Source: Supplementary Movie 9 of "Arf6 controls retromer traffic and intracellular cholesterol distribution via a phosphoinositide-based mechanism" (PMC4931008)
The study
The authors use immortalised mouse embryonic fibroblasts in which Arf6 can be deleted with tamoxifen, and study membrane traffic, the lipid PI4P and the distribution of cholesterol in the cells.

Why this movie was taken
It is part of a live drug test. An Arf6 knockout cell expressing GFP-SNX6, a fluorescently tagged sorting nexin that works with retromer, was filmed before and after adding 1 µM phenylarsine oxide (PAO), a PI4-kinase inhibitor. This movie shows the cell about 34 min after PAO was added; Movie 8 is the same cell before the drug, and Movie 7 is a knockout cell given only the solvent DMSO. Spinning-disk confocal, 37 °C, single panel, shown in inverted grey (dark means more GFP-SNX6). The printed clock runs from 0.0 to 119.4 s, about 0.3 s per distinct frame; many frames in the file are repeats. Scale bar 10 µm.

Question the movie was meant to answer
What do GFP-SNX6 structures look like, and how do they behave, in an Arf6 knockout cell in PAO, and are tubules present?

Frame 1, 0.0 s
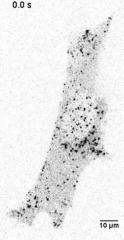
GFP-SNX6 marks endosomes from which cargo is sorted for retrieval, in a spread, elongated fibroblast lacking Arf6. From other work, SNX6 pairs with SNX1 or SNX2. Their BAR and lipid-binding domains recognise curved, phosphoinositide-bearing endosomal membrane and help shape it into tubules. Motors pull on these tubules (SNX6 itself binds the dynein-dynactin subunit p150Glued), and scission releases carriers toward the Golgi. PI4P can weaken the SNX6-p150Glued link, so PI4P levels could affect how tubules are pulled, detached or delivered. The experiment asks what SNX6 membranes do when PI4-kinase activity is inhibited without Arf6; PAO also reacts with protein thiols, so its effects need not all come through PI4P.

About 34 min into PAO, SNX6 is still on membranes: discrete puncta, most likely endosomes, stand out above a diffuse cytosolic pool. They crowd beside the nucleus, probably near the centrosome and Golgi, and also gather in the cell's tips. The pale oval is probably the nucleus, low in cytosolic GFP, with endosomes above or below it. Most structures are compact, and no long tubule is evident. A few short, bent profiles near the juxtanuclear cluster could be stubby tubules or touching endosomes; coordinated movement would help tell them apart.

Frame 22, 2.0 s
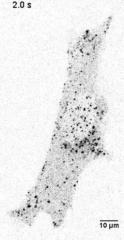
Most SNX6 endosomes hold their positions over these 2 s, including the row along the cell edge, the three aligned puncta in the lower cytoplasm and most of those over the nucleus. They are probably tethered or paused between motor-driven runs.

At least one still travels: a bright endosome between the nucleus and the forked end moves about 1.5 µm away from the nucleus, mostly within the first 0.8 s, then nearly stops. That short, directed burst fits a microtubule motor, perhaps kinesin if plus ends point outward there, so transport is not abolished in PAO. The endosome looks stretched at 0.4 s but is round again afterwards, which could be a brief tubule or simply movement during the exposure.

Near the forked end, a thin profile persists between two bright puncta. It may be a short tubule, or small endosomes lined up. No long tubule extends or breaks off, though 2 s is a short sample and only the pre-drug movie can show whether this is due to PAO.

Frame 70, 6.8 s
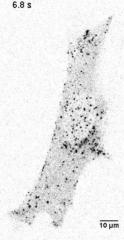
SNX6 endosomes remain mostly anchored, but a thin SNX6 strand near the forked end is lost within a few tenths of a second. It joins two bright endosomes about 5 µm apart as a continuous, curved line until about 5.6 s, so it has lasted for seconds rather than flickering, which strengthens the case for a tubule over a row of endosomes. By 6.0 s its link to the lower endosome has gone. At 6.4 s the upper endosome carries a faint arm pointing to the side, and by 6.8 s this arm is short and stout, while a faint punctum stays near the lower endosome. A tubule that was released or cut at one end, swung free and began to retract would look like this; I see no carrier moving away. If it is a tubule, PAO does not eliminate SNX6 tubulation here.

Of the three aligned endosomes in the lower cytoplasm, the middle one draws close to its brighter neighbour around 5.2 s and is no longer distinct by 6.0 s, consistent with docking, fusion or a focus change. In the left prong, an endosome starts toward the tip from about 4.5 s and covers about 1.5 µm, probably on a microtubule. The SNX6 row at the cell edge stays put; it may be a tubule or tightly spaced endosomes.

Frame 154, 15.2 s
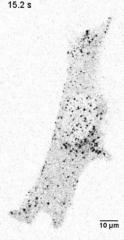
Directed SNX6 transport continues in PAO alongside the many anchored endosomes. In the left prong, one endosome can be followed toward the tip until about 11 s, when it stops close to it; the part of the run in this stretch covers about 2 µm, at roughly 0.6 µm/s. That is slow for a single motor run but steady, so a kinesin working against drag, or in a tug-of-war with dynein, is plausible. Behind it a second endosome joins the bright one at the base of the prong near 11.5 s, and together they then creep about 1 µm inward, as if docked.

Between the nucleus and the forked end, another endosome holds still until about 12.4 s, then shifts roughly 2 µm toward the nucleus and the inner-curved edge by 15.2 s. If microtubule plus ends point outward here, dynein is a likely motor, though a step this small could be passive.

The side arm of the endosome near the fork shortens and is gone by about 9 s, and the strand does not reform, which fits retraction of a short tubule into its parent endosome.

The SNX6 row at the cell edge keeps brighter beads at fixed positions along a fainter line. Closely spaced endosomes or a beaded tubule would both look like this. The juxtanuclear cluster persists without sending out a clear tubule.

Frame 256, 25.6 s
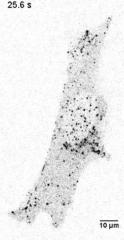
SNX6 membranes make fast, long runs while most of their neighbours stay anchored. Beside the nucleus, an endosome near the cell margin travels about 7 µm along the edge toward the forked end between 15.2 and 17.6 s, at about 3 µm/s, then stops next to other endosomes. In the thin extension at the upper end, a bright endosome that had been stationary loses about 40% of its signal from about 22 s, just as a faint SNX6 carrier leaves it and runs nearly 10 µm toward the nucleus in about 2 s before slowing. This could be release of a carrier, or a small docked endosome departing; no tubule is resolved at the moment of departure. The speeds fit microtubule motors, probably dynein for the nucleus-ward run, so they and their tracks still work in PAO.

The SNX6 row along the lower margin stays in place as a line with fixed, brighter beads. It neither lengthens clearly nor sheds a carrier here, so it does not resemble a tubule being actively pulled and cut, and its make-up stays open.

Beside the nucleus, endosomes near the short side projection press together until some are hard to separate; clustering or docking is probable, but fusion cannot be shown. In the left prong, a bright endosome shifts about 1 µm inward and looks stretched at the end, perhaps a neighbour or a short tubule.

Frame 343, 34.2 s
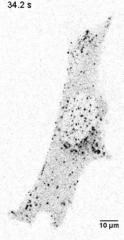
SNX6 endosomes remain largely anchored over these 8.6 s, and most movement consists of rearrangement within clusters. In the left prong, a fainter endosome on the tip side reaches the bright one by about 27.6 s. The bright body then lengthens along the prong into a bar of about 3-4 µm by 31 s, which persists. Endosomes drawn together by a motor would give this, as would a short tubule growing from one of them; nothing detaches from it.

In the juxtanuclear group, neighbouring endosomes below the nucleus come together from about 29.8 s into a short bar roughly 2-3 µm long, which also persists. Docked endosomes or a stubby tubule would both fit; it neither extends outward nor releases a carrier. The group to its left opens into a small ring around a paler centre by the end. This could be several endosomes around another organelle, or SNX6 domains on one enlarged endosome, which this resolution cannot separate.

In the thin upper extension, the endosome that lost signal earlier begins a slow creep toward the nucleus along the cell edge. The SNX6 line at the lower margin keeps its place and its fixed beads. That fits tethering along the edge, perhaps to cortical cytoskeleton, rather than pulling by motors.

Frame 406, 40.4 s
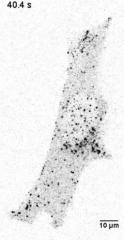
SNX6 endosomes pair and separate locally, and at least one makes a long run. In the lower cytoplasm, a faint endosome starts beside a small group near 36 s and travels about 8.5 µm toward the nucleus by 39.2 s, at about 2.7 µm/s, then stops and holds. This speed and sudden stop fit dynein on a microtubule. In the upper end, the endosome creeping along the edge of the thin extension also advances toward the nucleus, by about 1.5 µm and far more slowly.

Nearby in the lower cytoplasm, two neighbouring endosomes start about 1-2 µm apart, appear bridged at 35.2 s, and separate into distinct puncta again by 37.4 s. By 40.4 s they sit close together as a short bar turned to a new angle. Repeated contact fits docking or a short membrane link that lets the pair pivot; fusion cannot be shown.

Below the nucleus, the short bar now resolves into separate puncta and the ring beside it loses its open centre. This favours clustered endosomes over the stubby tubule or single enlarged endosome I had left possible.

In the upper end of the cell, SNX6 forms a linear profile of several micrometres running from the brightest body, either a short tubule or aligned endosomes. The margin line stays put and beaded, its nuclear-side stretch dimming near the end. I see no tubule extend and break off.

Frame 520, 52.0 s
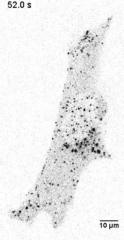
An SNX6 carrier leaves an endosome and runs toward the nucleus, the clearest departure so far in PAO. The endosome, at one end of a row in the lower cytoplasm, is elongated until 42.0 s and stretches toward the nucleus at 42.2-42.4 s. A faint punctum then separates, and the parent becomes round and about a fifth dimmer. The punctum covers about 10 µm in 2.6 s, near 4 µm/s, then slows and reaches the edge of the juxtanuclear cluster by about 48 s. A short tubule pulled out and cut would look like this, but a small docked endosome leaving would too. In the left prong, another punctum runs about 7 µm inward at 43-45 s, ending beside an anchored endosome. Both fit dynein.

In the same row, an endosome becomes distinct by about 41 s some 2 µm from its bright neighbour, and by 52 s that neighbour has shifted to meet it. The pivoting pair nearby separates and has turned to a new angle by 48.0 s, yet stays within about 2 µm, as a shared tether or confinement by cytoskeleton would allow.

In the upper end, the linear profile holds its place, so a stable tubule or aligned endosomes remain possible. The endosome creeping along the edge there gains about 3 µm more toward the nucleus. The margin line persists; a faint punctum leaving its nuclear end at about 39 s has crept some 6 µm along the edge by 51 s.

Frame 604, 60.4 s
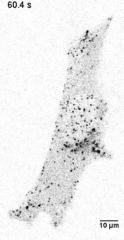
The endosome pair in the lower cytoplasm now comes apart. The two close up by 53.2 s and read as a short bar until about 58 s. From 58.6 s one member moves away toward the left prong, reaching two fainter puncta already lying there, and by 60.4 s the three form an elongated body about 3 µm from the partner that stayed put. A motor-driven step along a microtubule would fit this, with the earlier contact being docking rather than fusion.

In the upper end, a faint SNX6 punctum leaves the neighbourhood of an anchored endosome at about 58.3 s and runs about 5.5 µm toward the nucleus by 59.7 s, near 4 µm/s. At the base of the left prong, a brighter endosome advances about 3 µm toward the nucleus from 57 s. Inward transport, probably by dynein, thus goes on at both ends of the cell.

Above the notch of the fork, SNX6 puncta line up in a long arc between the two prongs. Most keep their separate positions along it, which favours endosomes held along a shared track, perhaps an actin or microtubule bundle, over a tubule. The margin line keeps its fixed beads and its shorter neighbour has faded. The juxtanuclear cluster remains in place, and I see no tubule being pulled from it.

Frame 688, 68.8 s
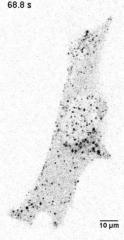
In the lower cytoplasm, the SNX6 body that had moved off links back to its partner. At 60.4-61.0 s it is a compact, elongated profile. At 61.2-61.4 s it becomes a continuous line of about 4-5 µm reaching the partner, and by 61.6 s the partner stands alone again with faint puncta left behind. A brief tubule that retracted would look like this, as would an endosome sliding back along a row. The partner stays anchored, and from 66.0 s two endosomes appear beside it.

Two SNX6 structures leave the upper end for the nucleus. One departs next to a stationary endosome at about 66.5 s and runs some 7 µm within about 2.5 s. A second emerges stretched from the crowd at 67.4-68.2 s and rounds up as it advances. Dynein is the likely motor for both.

A punctum at the edge of the juxtanuclear cluster drifts outward from about 61 s and has moved about 4 µm by 68.8 s, passing a neighbour that was already there. No tubule links it to the cluster, and its slow pace could be passive.

The margin line keeps its place and its fixed beads; a tethered, beaded tubule or aligned endosomes both remain possible.

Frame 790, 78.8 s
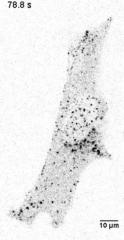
A single SNX6 endosome makes a long inward run through the upper half of the cell. It leaves the crowded upper end and travels about 14-15 µm toward the nucleus between 69 and 75 s, at about 2.4 µm/s, stretching slightly as it passes a stationary endosome at 72 s. It then slows sharply and is nearing the nucleus at 78.8 s. Dynein on a microtubule fits best. In the lower cytoplasm a fainter punctum moves about 6-7 µm toward the nucleus from 74.6 s to 79 s. Inward transport therefore persists in PAO, and neither mover trails a visible tubule.

On the inner-curved cell edge, a punctum becomes a bar about 2 µm long by 70.4 s, lying roughly across the margin. It holds there until 77.2 s, then resolves at 78.8 s into an edge punctum and another about 2.5 µm away, deeper in the cytoplasm. A stubby tubule that divided would look like this, but a faint neighbour was already present at 68.8 s, so two docked endosomes separating is at least as likely.

Above the notch of the fork, two faint neighbours draw together around 72.0 s and become one brighter endosome from 73.8 s, which stays. That fits fusion or tight docking, though overlap or focus could add to its brightness. The margin line keeps its beads in place.

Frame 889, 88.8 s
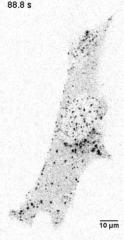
Within the juxtanuclear cluster, two bright SNX6 endosomes that had sat side by side close into one large body. They touch by about 80 s, look like a ring at 81-82 s and form a single bright mass at 83-86 s, but two lobes are visible again by 87-89 s. Tight docking, or one passing over the other, explains this better than complete fusion, because they come apart again.

At the inner-curved cell edge, the edge punctum stays put while its deeper partner, first about 2.5 µm away, starts toward it from 83.8 s. The partner reaches it near 87 s and slides past toward the nuclear end, about 3 µm in all, so that the two sit close together at 88.8 s. A microtubule motor or a shared cytoskeletal tether could drive this; their return to contact favours two endosomes over the divided stubby tubule I considered at 78.8 s.

On the opposite margin, below the persistent line, a single punctum elongates along the edge by 82.2 s and resolves into two about 3 µm apart by 85.6 s, which then remain. A short tubule that divided would fit, as would two overlapping endosomes moving apart; no carrier leaves. The endosome that ran in from the upper end creeps up to the edge of the nucleus by about 85 s. The margin line keeps its fixed beads.

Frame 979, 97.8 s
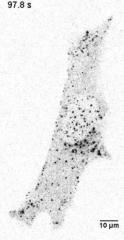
SNX6 endosomes mostly make small, confined moves, but a few faint ones still travel. Across the nuclear region, above or below the nucleus, one punctum crosses about 9 µm toward the juxtanuclear cluster between 89 and 93.5 s, near 2 µm/s, and a second covers about 6 µm the same way at 92-95.5 s. Both head to where the centrosome and Golgi probably lie, as dynein transport would.

The pair at the inner-curved edge drifts apart again. Its brighter member creeps about 1 µm toward the nuclear end while its partner stays put, widening the gap from roughly 1.5 to 2.3 µm. This supports two loosely tethered endosomes over fusion. Small puncta line up below them by 96.4 s, as endosomes gathered along the edge or a beaded tubule.

At the base of the right prong, a loose cluster draws into a short, curved profile at 94.8-96.4 s, then blurs by 97.8 s; clustering, a stubby tubule or a focus change could explain it. The endosome at that prong's tip is stronger from about 92 s, so outward delivery is possible, but I cannot trace its arrival.

A thin strand of about 4 µm seems to reach from the margin line to an inner endosome near 91.8 s only, too brief to establish a tubule. The margin line keeps its fixed beads.

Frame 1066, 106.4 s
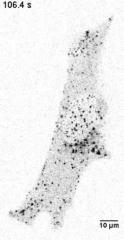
A faint SNX6 carrier makes the longest fast run seen in PAO. It leaves the loose cluster at the base of the right prong at about 98.5-99 s and travels roughly 18-20 µm toward the nucleus in about 5 s, at 3-4 µm/s, arriving below the juxtanuclear cluster by 104 s. Its speed, direction and smooth path are what dynein on a microtubule would give. It travels as a small punctum and no tubule is seen pulling out of the cluster first, though it is too faint to exclude a short one.

Below the juxtanuclear cluster, two touching endosomes form a short bar lying across the cell at 99.2 s and read as a pair by 102.2 s. The incoming carrier lines up with them at 103.1-103.7 s, so they briefly look like a beaded row, and by 105.0 s separate puncta remain. Endosomes gathering after transport explain this better than a beaded tubule. In the thin upper extension, another endosome moves some 5-6 µm toward the nucleus between 98 and 106 s.

In the lower cytoplasm, faint SNX6 appears between the margin and a stationary endosome from about 100.8 s and becomes a distinct endosome by 105-106 s, through arrival or a rise into focus. The curved profile at the right prong's base becomes compact puncta, which favours clustering over a stubby tubule. The margin line keeps its place.

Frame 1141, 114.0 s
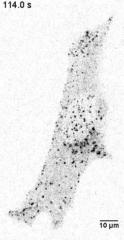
SNX6 endosomes still make short directed moves late in PAO, and two of them go toward the nucleus. In the lower cytoplasm, a single endosome stays put until about 110 s, then advances roughly 2 µm nucleus-ward by 114.0 s in small, steady steps. Dynein is a plausible motor, but this step is also small enough for passive drift of the surrounding cytoskeleton.

Below the juxtanuclear cluster, two endosomes close into one short body by 109.0-110.2 s and part by 111.6 s. Afterwards the nearer, brighter one sits some 2-3 µm closer to the cluster than the brightest punctum did at the start, and by 114.0 s it can no longer be separated from a third endosome. This looks like sequential docking during inward movement; changing brightness within the group, or fusion at the end, cannot be excluded.

In the left prong, two bright SNX6 bodies are joined by a thin, partly beaded link of about 3 µm from about 107 to 111 s. By 113 s the link has gone and puncta are left in a diagonal row. A short tubule that broke or retracted, or small endosomes strung along one track, would both fit, and no carrier is seen to leave. The margin line stays beaded and in place.

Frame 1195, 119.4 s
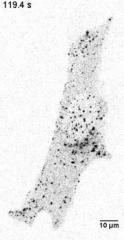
SNX6 endosomes end the movie mostly compact and anchored, with one more fast run. Near the inner-curved edge, a lone endosome sets off at about 118.0 s, moves about 4 µm nucleus-ward in 1.2 s, and can no longer be told apart from an edge endosome by 119.4 s; a microtubule motor is likely. Just below the juxtanuclear cluster, the brightest body stretches into a bar about 2 µm long by 115.8 s, then turns to lie across the cell from about 116.8 s and holds that way. Since two endosomes met nearby earlier, a docked pair pivoting is likely, though a stubby tubule would look the same. Beside the notch of the fork, an endosome lengthens from about 117 s into a thin line of 3-4 µm that persists to the end, a tubule candidate, though flattening or a second endosome would fit. The margin line stays fixed and beaded.

Over two minutes in PAO, SNX6 keeps its membrane association, and small carriers still run micrometres at motor speeds, mostly toward the nucleus. Tubules are at most short and ambiguous, and no long tubule is clearly pulled out, cut and carried off whole. That would fit PI4P having a role in tubule formation or pulling, but only the pre-drug and DMSO movies can attribute it to PAO, and PAO's thiol chemistry leaves other targets open.

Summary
SNX6 works with retromer on endosomes, where related sorting nexins are known to help shape membrane into tubules that motors pull and scission releases as carriers. In this Arf6-null fibroblast, about 34 min into PAO, GFP-SNX6 stays on compact endosomes throughout. They crowd beside the nucleus, lie above or below it, and gather in the cell's tips. Most are anchored or confined at any moment, and many meet, pivot and part locally. Against this background, small and often faint SNX6 carriers make fast, long runs in most stretches of the movie: about 10 µm from the thin upper extension at 22-24 s, 8.5 µm at 36-39 s, 10 µm and more from 42 s, about 17 µm through the upper half from 69 s, and 18-20 µm from the right prong at 99-104 s. Typical speeds are 2-4 µm/s and most go toward the nucleus, as dynein transport would; fewer go outward, such as the slow run to the left prong's tip at 4.5-11 s. SNX6 has been linked to dynein through dynactin's p150Glued subunit (PMC2714578).

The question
In PAO, SNX6 marks mainly discrete puncta, mostly stationary, with occasional fast runs. Long, dynamic tubules are not evident, but short candidates exist: a strand of about 4-5 µm near the fork from 0 to 5.8 s, which lets go at one end and shortens; an endosome that stretches and releases a running punctum at 42 s; a line at 61.2-61.4 s; and a thin line beside the notch at 117-119 s. Aligned or docked endosomes could mimic each. By contrast, the untreated knockout cell of Movie 6 pulls out a tubule of about 5 µm that detaches and travels whole, and I saw nothing as clear here. The movie therefore answers what the prevailing structures look like, and only partly whether tubules exist. Before the drug the same cell (Movie 8) also shows mainly puncta with fast runs, and elongated SNX6 objects were about as common by one simple shape measure, which cannot tell tubules from aligned endosomes. An effect of PAO needs more cells and a closer tubule count.

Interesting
First, the margin line keeps its place for two minutes with brighter beads at fixed positions; its apparent flicker between smooth and beaded is no larger than image noise. It could be a tethered, beaded tubule or endosomes held along cortical cytoskeleton. I am confident of its position, not its structure; super-resolution or correlative electron microscopy, with actin and microtubule labels, would distinguish them.

Second, carriers leave bright endosomes that dim as they go, by about 40% at 22 s and a fifth at 42 s. Part of the SNX6 membrane seems to split off and travel, but whether by tubule scission or by undocking of a small endosome is unclear. A luminal or membrane cargo imaged faster, with a dynein inhibitor as a test, would tell them apart.

Third, a bright SNX6 body at the upper end of the cell occupies almost the same place throughout, with a linear profile beside it from about 25 s for at least half a minute. It may be a stable peripheral sorting site or a tight endosome cluster. I am fairly sure it persists, unsure what it is. Photobleaching would test SNX6 turnover, and VPS35, EEA1 and LAMP1 would identify it.

